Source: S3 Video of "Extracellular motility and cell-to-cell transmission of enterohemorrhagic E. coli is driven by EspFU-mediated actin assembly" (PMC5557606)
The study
These bacteria stay outside host cells, attach tightly and make the host build actin "pedestals" beneath them. EPEC does this through its receptor protein Tir, EHEC through the effector EspFU. The authors compare what the two pathways do during infection, using engineered EPEC strains and several host cell types.

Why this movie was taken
It is the EPEC-pathway part of live imaging on polarized epithelial cells; a companion movie shows a strain using the EHEC pathway. JEG-3 (human placental epithelial) monolayers were infected for 6 h before imaging with EPEC Y474*, a tir-deleted EPEC carrying a plasmid for HA-tagged wild-type Tir. Phase contrast, 20x objective, 37°C, one image every 30 s; no fluorescent marker, so actin is not labelled. The file opens on a wide field (clock 00:00:00, scale bar 100 µm) and ends on a magnified view (scale bar 25 µm). The caption says the inset shows a macrocolony, meaning a discrete focus of bacteria; whether the magnified view repeats the same time period is not stated.

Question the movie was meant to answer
How do individual bacteria and bacterial groups behave over time on the monolayer, including at borders between host cells?

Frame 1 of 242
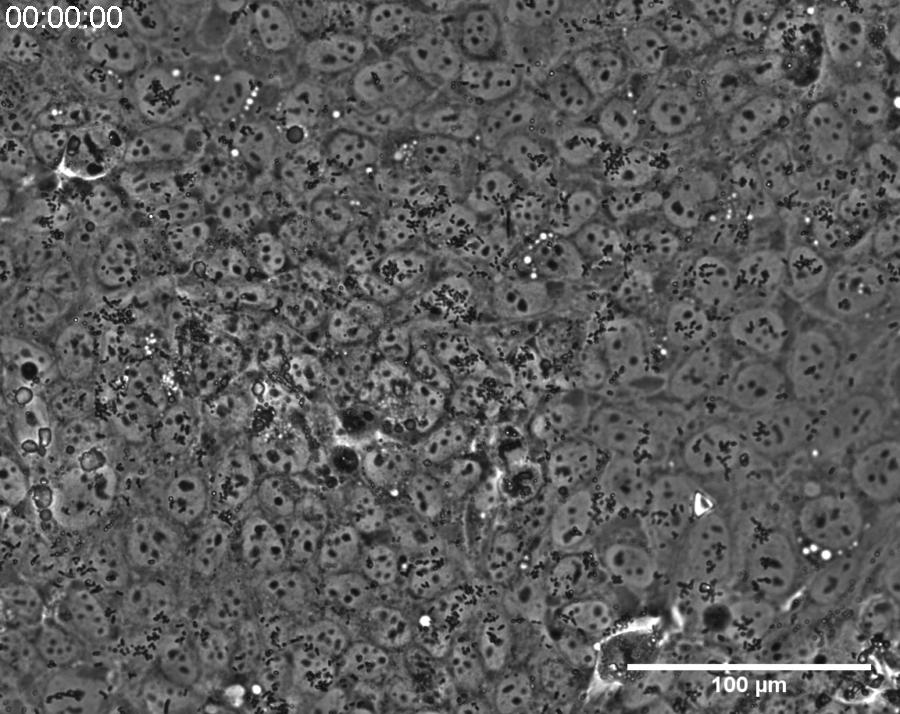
The JEG-3 host cells form a confluent epithelial sheet, and EPEC has colonized its surface for six hours. Pale oval nuclei packed side by side, each with a few round dark nucleoli, mark the individual cells; the smaller dark rods are bacteria. From other work, EPEC injects Tir through its type III secretion system. Tir inserts into the host plasma membrane and binds intimin on the bacterium, and this clustering leads host kinases to phosphorylate tyrosine 474. Nck then binds, and N-WASP and the Arp2/3 complex assemble branched actin beneath the microbe (PMC6310289). Because this strain's only Tir comes from the plasmid, pedestals here should run mainly through that pathway. Actin is unlabelled, so pedestals must be inferred from how bacteria move.

Colonization is already widespread but patchy: some cells carry scattered single rods or pairs, while others carry discrete groups of tens. These macrocolonies probably grew by division of attached founders, though clumped arrival could also produce them. Most of the sheet looks intact. A large, bright-edged cell near the upper left holds a dark bar across its middle, as a metaphase plate would look, so at least some of the rounded cells are probably dividing; others with retracted bright edges may be stressed. The movie can now test whether bacteria stay put, travel or multiply, and whether cell borders, faint here, stop or split a colony.

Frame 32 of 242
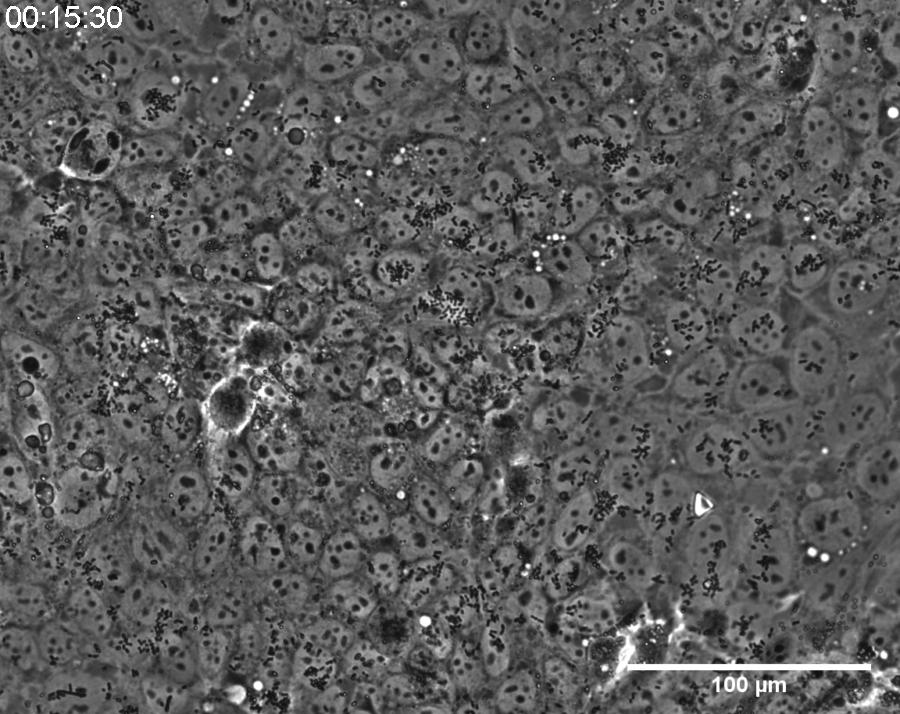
The host sheet is still renewing itself under infection: several JEG-3 cells are in or near mitosis. The large cell near the upper left keeps its bar of condensed chromosomes across the middle until about 13 min, and by 15 min the bar has broadened and blurred, as if anaphase were about to start. Two adjacent dark, rounded cells near the middle of the sheet spread back into the monolayer by about 8 min. A second pair, each with dark condensed lobes, sharpens a bright contact between them and is flattening by 15 min, as daughters do after cytokinesis. Another cell balls up from about 8 min and by 15 min has a rounded neighbour, either a sister or a separately rounding cell. Bright-edged cells that stay retracted may still be stressed.

The larger macrocolonies meanwhile stay over the same host cells while their rods shuffle. One toward the upper left keeps a compact outline at first, then widens slightly by 15 min as its rods space out and probably multiply. Its bacteria are held at the surface yet able to move locally, probably on pedestals. Border crossing cannot yet be judged.

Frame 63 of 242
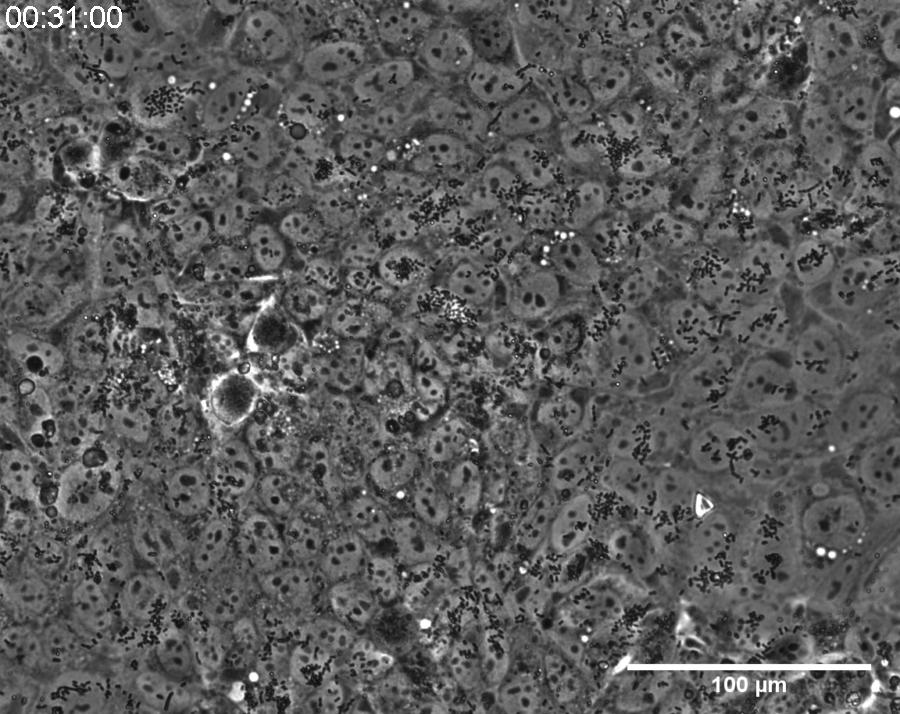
A JEG-3 cell completes chromosome separation and cleavage despite the infection around it. In the large rounded cell near the upper left, the chromosome plate splits into two dark bars by about 17.5 min, the sets move apart by 19.5 min, and by 27 min two bodies face each other across a bright contact. Extra dark bodies near the poles leave it unclear whether every chromosome was captured. The two rounded cells left of centre are still rounded. The upper one drew into a sharper ball by about 23 min, trailing a bright tether as if keeping an attachment while retracting. Neither shows a furrow, which weakens my sister-cell idea; separate mitotic entries or stress both fit. Near the lower right, retracted cells have flattened, so the sheet is partly re-spreading.

The bacteria stay on individual host cells. Over several cells on the right side, rods that were loosely spread at 15 min form denser groups by 31 min, and dark rod cover across that side rises slightly. The upper-left macrocolony elongates over the same cell and remains larger than at the start. Growth probably contributes, along with local shifting on Tir-driven pedestals or moving host membrane; no clear border crossing is visible.

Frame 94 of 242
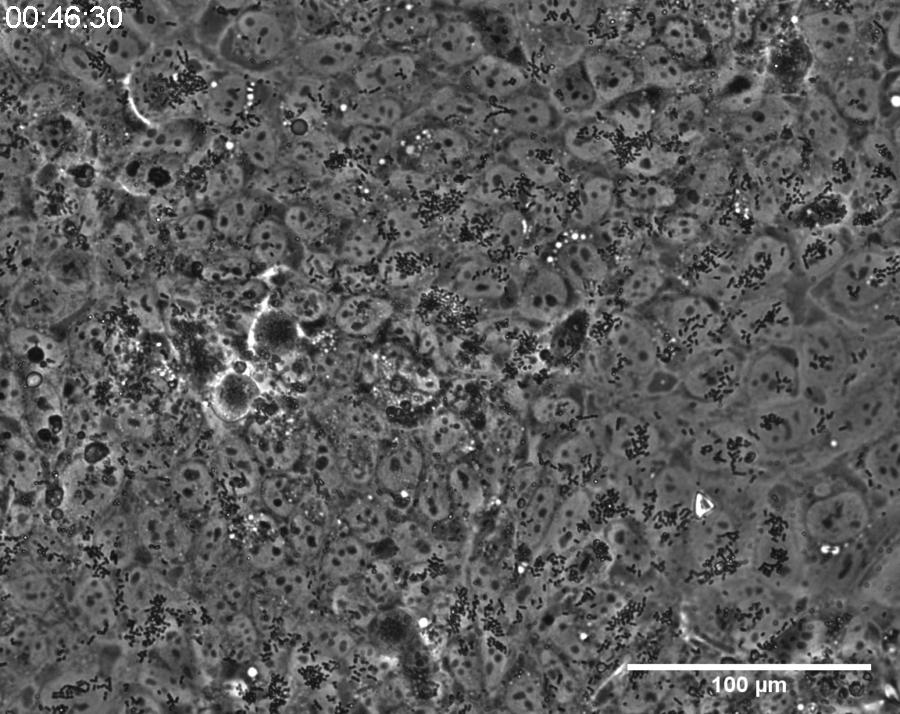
Macrocolonies are staying with their host cells even as those cells change shape. The cell beneath the upper-left macrocolony gains a thin bright edge by about 38 min, which becomes a strong curved margin by 43 min, as if that side were lifting or retracting, yet the rods remain clustered over it. Bacteria held to the membrane, probably by Tir-intimin binding, would be expected to do this, and it shows that some colony reshaping can come from the host cell rather than bacterial travel. Toward the upper right, a heavily colonized cell darkens and contracts from about 41 min, and another darkens right of centre. Rounding for division or infection stress could explain either.

The newly divided upper-left pair loses its bright contact and flattens by about 39 min. In a cell just below it, a stippled nucleus without clear nucleoli condenses into a dark rosette by about 38-40 min, probably entering mitosis, though a dying nucleus could also condense. Just left of the sheet's centre, a granular cell brightens from about 41 min while a dark crescent widens along its lower edge, an early sign of injury or detachment. The two rounded cells left of centre remain rounded without a furrow. Colonies on the right remain dense, but I see no clear transfer across a cell border.

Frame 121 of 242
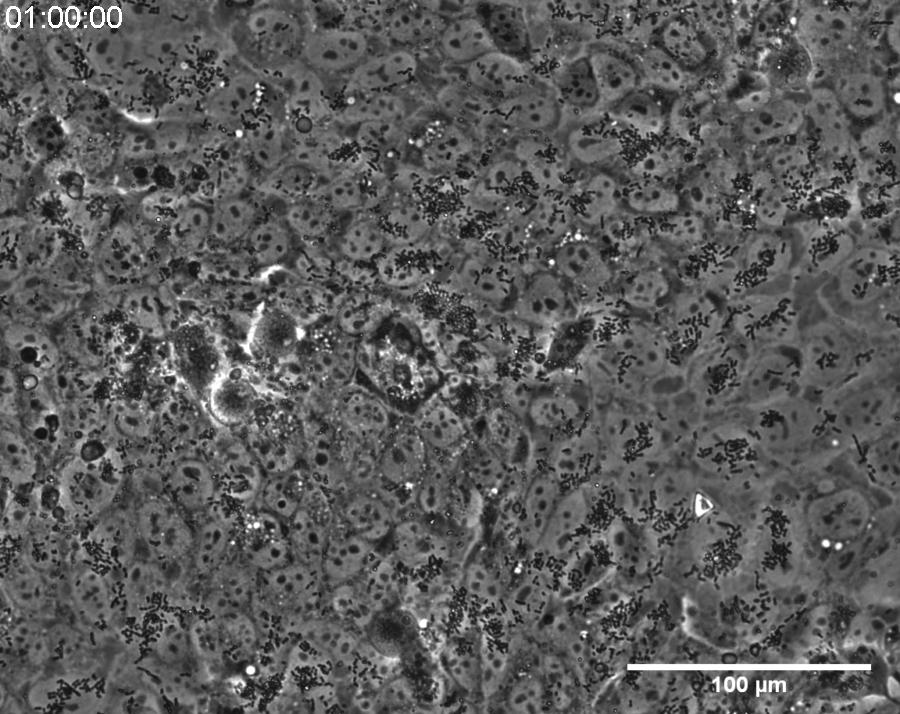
The host sheet is losing cohesion locally, while most macrocolonies hold their positions. The granular cell just left of the sheet's centre is pulling away from its neighbours: the dark crescent already present along its lower edge spreads round its left side from about 48 min and outlines most of it by the end. Its bright granules and lack of a furrow fit injury or death better than mitosis, though infection need not be the cause. Beside the two rounded cells, a third, darkly stippled cell becomes sharply outlined. The original pair has now stayed round for about 45 min without a furrow; stress or arrest is possible, but a slow ordinary mitosis could still look like this.

At the upper left, the bright margin swings below the macrocolony and shortens as the rods spread into looser groups. Host-membrane movement or flattening probably helps disperse them, alongside any pedestal-driven motility. On the right, several colonies keep their places over the same nuclei and grow denser. Dark rod cover across the sheet has risen steadily since the start, so multiplication probably contributes as well as gathering. I still cannot resolve a border crossing.

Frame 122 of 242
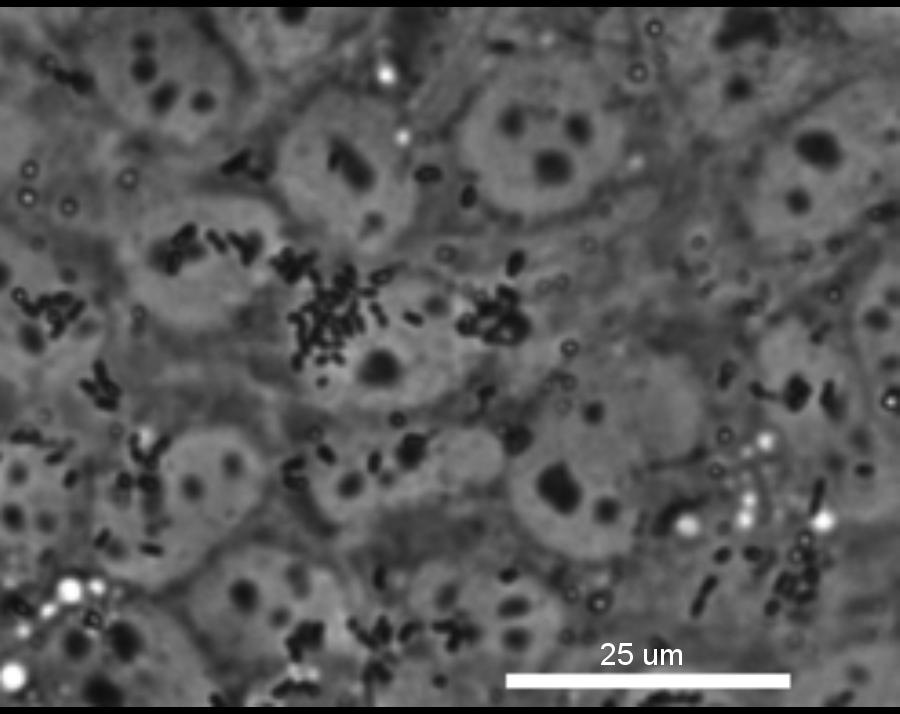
The jump from the wide field is a cut to a magnified view, not a change in the tissue, and it goes back to the start of the hour. The nuclei, nucleoli and rods here match part of the first wide frame one for one, so this scene is minute 0. The two scale bars disagree by about a quarter, so sizes are approximate.

At this scale the macrocolony is a loose, mostly single-layered patch of a few dozen rods, each about 2 µm long, beside and partly over one JEG-3 nucleus. Its flat, open packing fits bacteria individually anchored to the host membrane, probably by Tir-intimin binding, rather than a piled clump. Short end-to-end pairs suggest division may contribute to growth, though chance contact could look the same.

A second small group sits at the other side of that nucleus beside a dark round body about 3 µm across, rounder than any rod and probably a host vesicle or cell fragment. A broken string of rods reaches from the main colony to the neighbouring nucleus at its upper left. That string probably spans a cell border, but the junction is not visible. The following frames can test whether these rods travel across it.

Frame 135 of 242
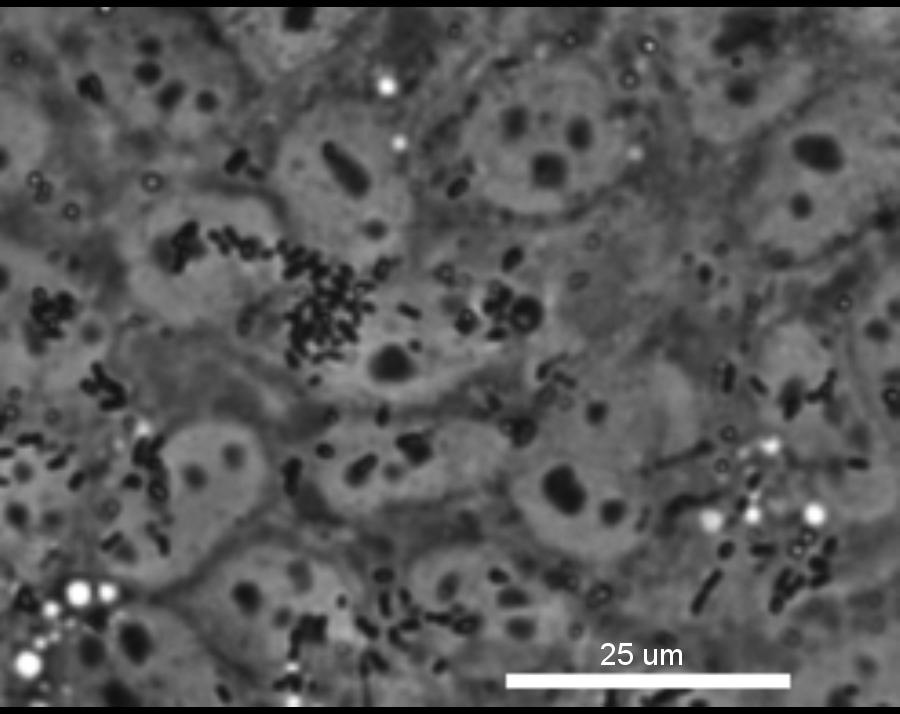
The rods are moving over their host cells while the macrocolony stays together. Over about 6.5 min, the cluster at its upper edge merges with the main patch, which becomes a more continuous, elongated band. The nearby nucleoli barely shift, so whole-cell movement cannot explain this. Displacements of a few micrometres over minutes are far slower than swimming and fit attached bacteria carried by actin pedestals, though local membrane flow could also contribute.

The string toward the upper-left nucleus has filled in and now forms a nearly continuous bridge between the two nuclei. This strengthens the case that the colony spans two cells, but I cannot follow one rod across an unseen junction.

Other groups behave differently: the one across the central nucleus opens up, a small group at the far left tightens, and rods at the bottom briefly line up as a chain, then separate. Local rearrangement therefore runs both ways, and these changes are too quick to be mainly growth.

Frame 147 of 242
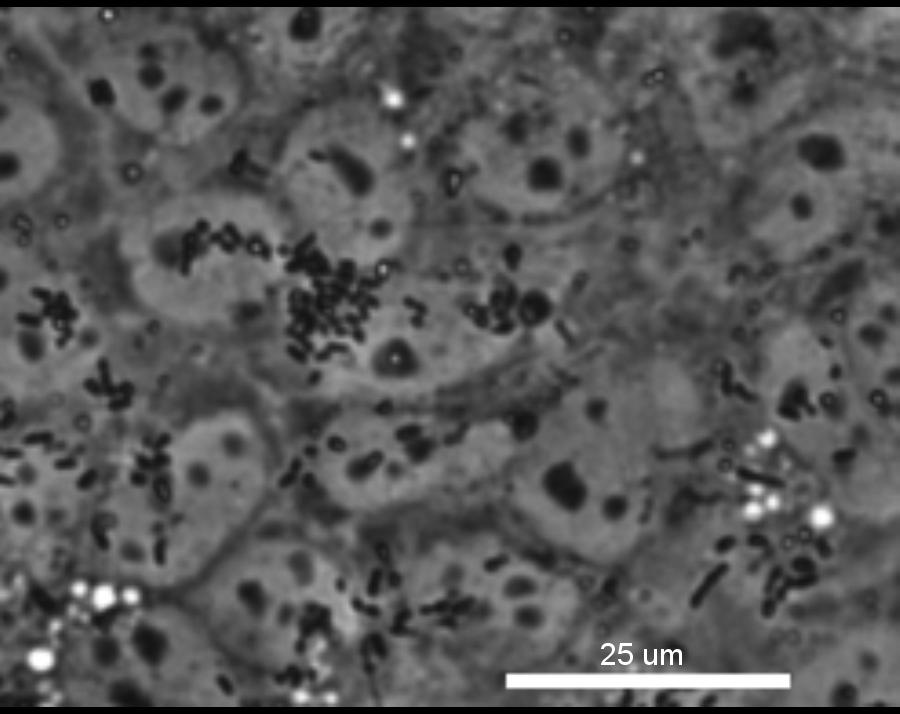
The bacteria are moving individually without dispersing, so macrocolonies loosen internally but stay over the same host cells. Over about 6 min at the stated interval, the compact clump at the left edge of the bean-shaped nucleus opens into separable rods. A stacked group between that nucleus and its right-hand neighbour spreads into a short diagonal chain. Rods below the first clump pivot roughly in place, while the nearby nucleoli hardly shift. Such rotation and short steps fit bacteria tethered by Tir-intimin, probably on pedestals that turn over and tilt, though ruffling of the host membrane could do the same.

The main macrocolony holds its position. Its bridge to the upper-left nucleus persists but is looser, with a small gap, so the continuity I noted earlier was transient; no rod clearly crosses a border. The far-left group that had tightened opens again. Some long rods near the bright vesicles at the lower right hardly move, so motility varies among bacteria.

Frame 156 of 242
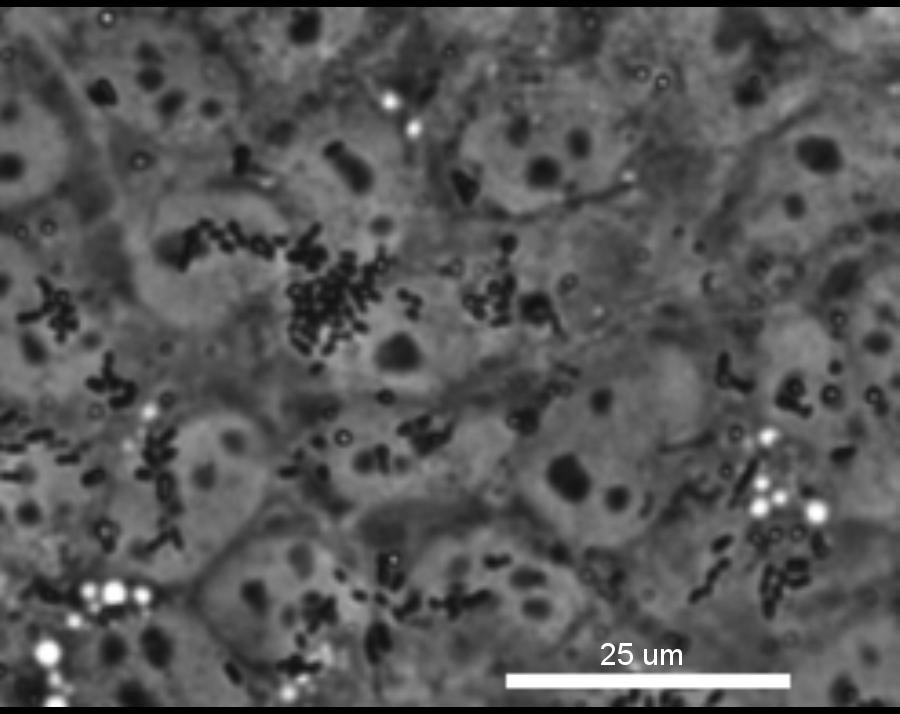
Attached EPEC keep pivoting on the host surface, and some now look anchored by one end. Beside the bean-shaped nucleus, one rod swings from lying flat to nearly end-on within about 2 min and stays that way. Below the clump, another turns diagonally, then meets a second rod to form a V, while the nucleus itself holds still. Pole-biased Tir-intimin contact on a shifting pedestal could act as such a hinge, though local membrane movement could too.

I wrote that the long rods near the lower-right vesicles hardly move; one has now rotated steeply upright. Its neighbour, straight until about 3 min into this interval, kinks into segments. This suggests daughters hinging at a septum, the best hint of division so far, though the split is not complete.

The main macrocolony and its bridge keep their places, with no resolved crossing. A bright host granule climbing past the clump probably reflects intracellular transport.

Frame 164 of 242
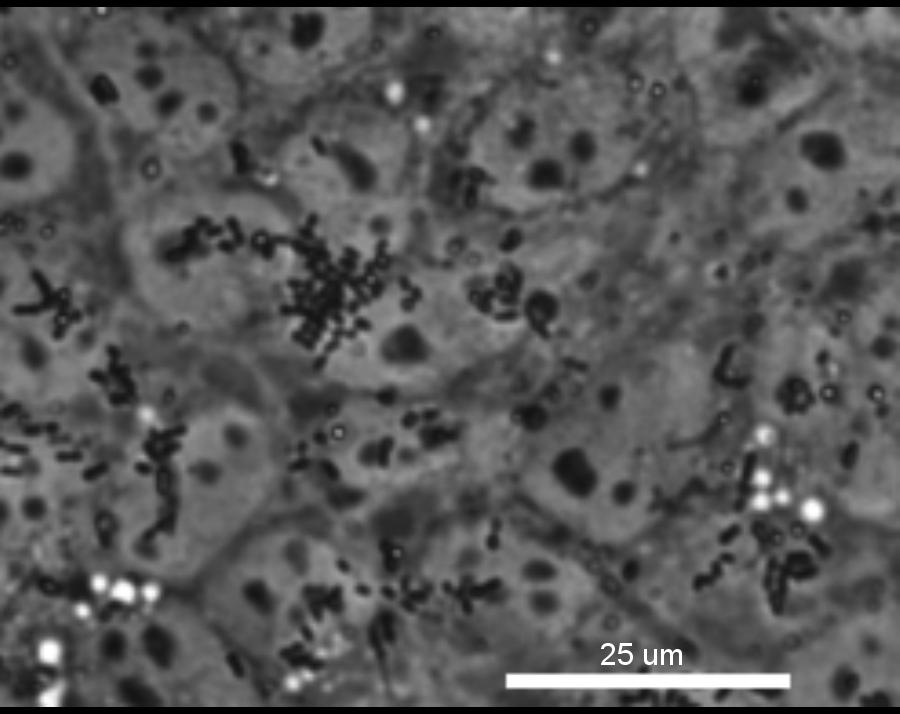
The attached EPEC keep moving in short, abrupt steps while the colonies as a whole stay put. The clearest case is a short pair over the right-hand nucleus at the bottom: it barely shifts for about 2.5 min, then within roughly 1.5 min swings from lying flat to upright and moves about 2 µm toward the nuclear edge, while the nucleoli below move much less. That pause-then-step pattern could reflect a pedestal reorganizing or a loosened contact re-forming, though local membrane movement could also do it. The two cells move as a unit, so they are probably undivided sisters.

Small groups also open up: two rods separate from the clump over the central nucleus, and a compact triangular group beside the upper nucleus spreads into distinct rods. Beside the bean-shaped nucleus, the V I described has closed into a curved chain, so that hinge was transient. Near the lower-right vesicles, the kinked rod has become a zigzag of about four joined segments. A single long rod bending at several regular points fits septa forming along it, so this is bacterial division in progress, though no segment is free yet. The main macrocolony and its bridge persist, with outer rods fanning outward but no resolved border crossing.

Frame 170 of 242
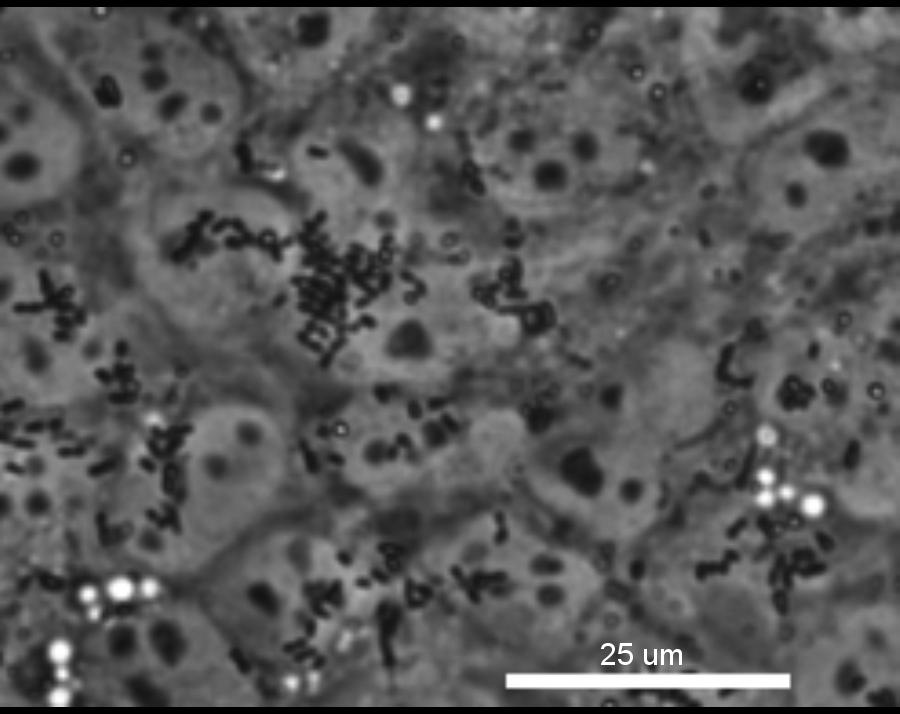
The attached EPEC keep rearranging in place, and over these 3 min the local trend is toward opening up. Beside the bean-shaped nucleus, the lower end of the curved chain kinks within about 1.5 min, then breaks into angled rods with gaps. To its left, a compact group unfolds over about 2.5 min into an L. The clump above also separates into distinct rods. A slight focus change may sharpen some rods, but not produce these new angles. Individual pedestals tilting or extending differently would pull neighbours apart this way, although membrane movement remains possible.

The host contributes some motion: the bean-shaped nucleus shifts about 1 µm toward its right-hand neighbour, but this alone cannot change the angles between rods.

The pair that stepped over the bottom nucleus now largely holds its new place, so it was probably re-anchored. The main macrocolony and its bridge also persist, its lower edge showing more separable rods. I see no clear border crossing or completed division.

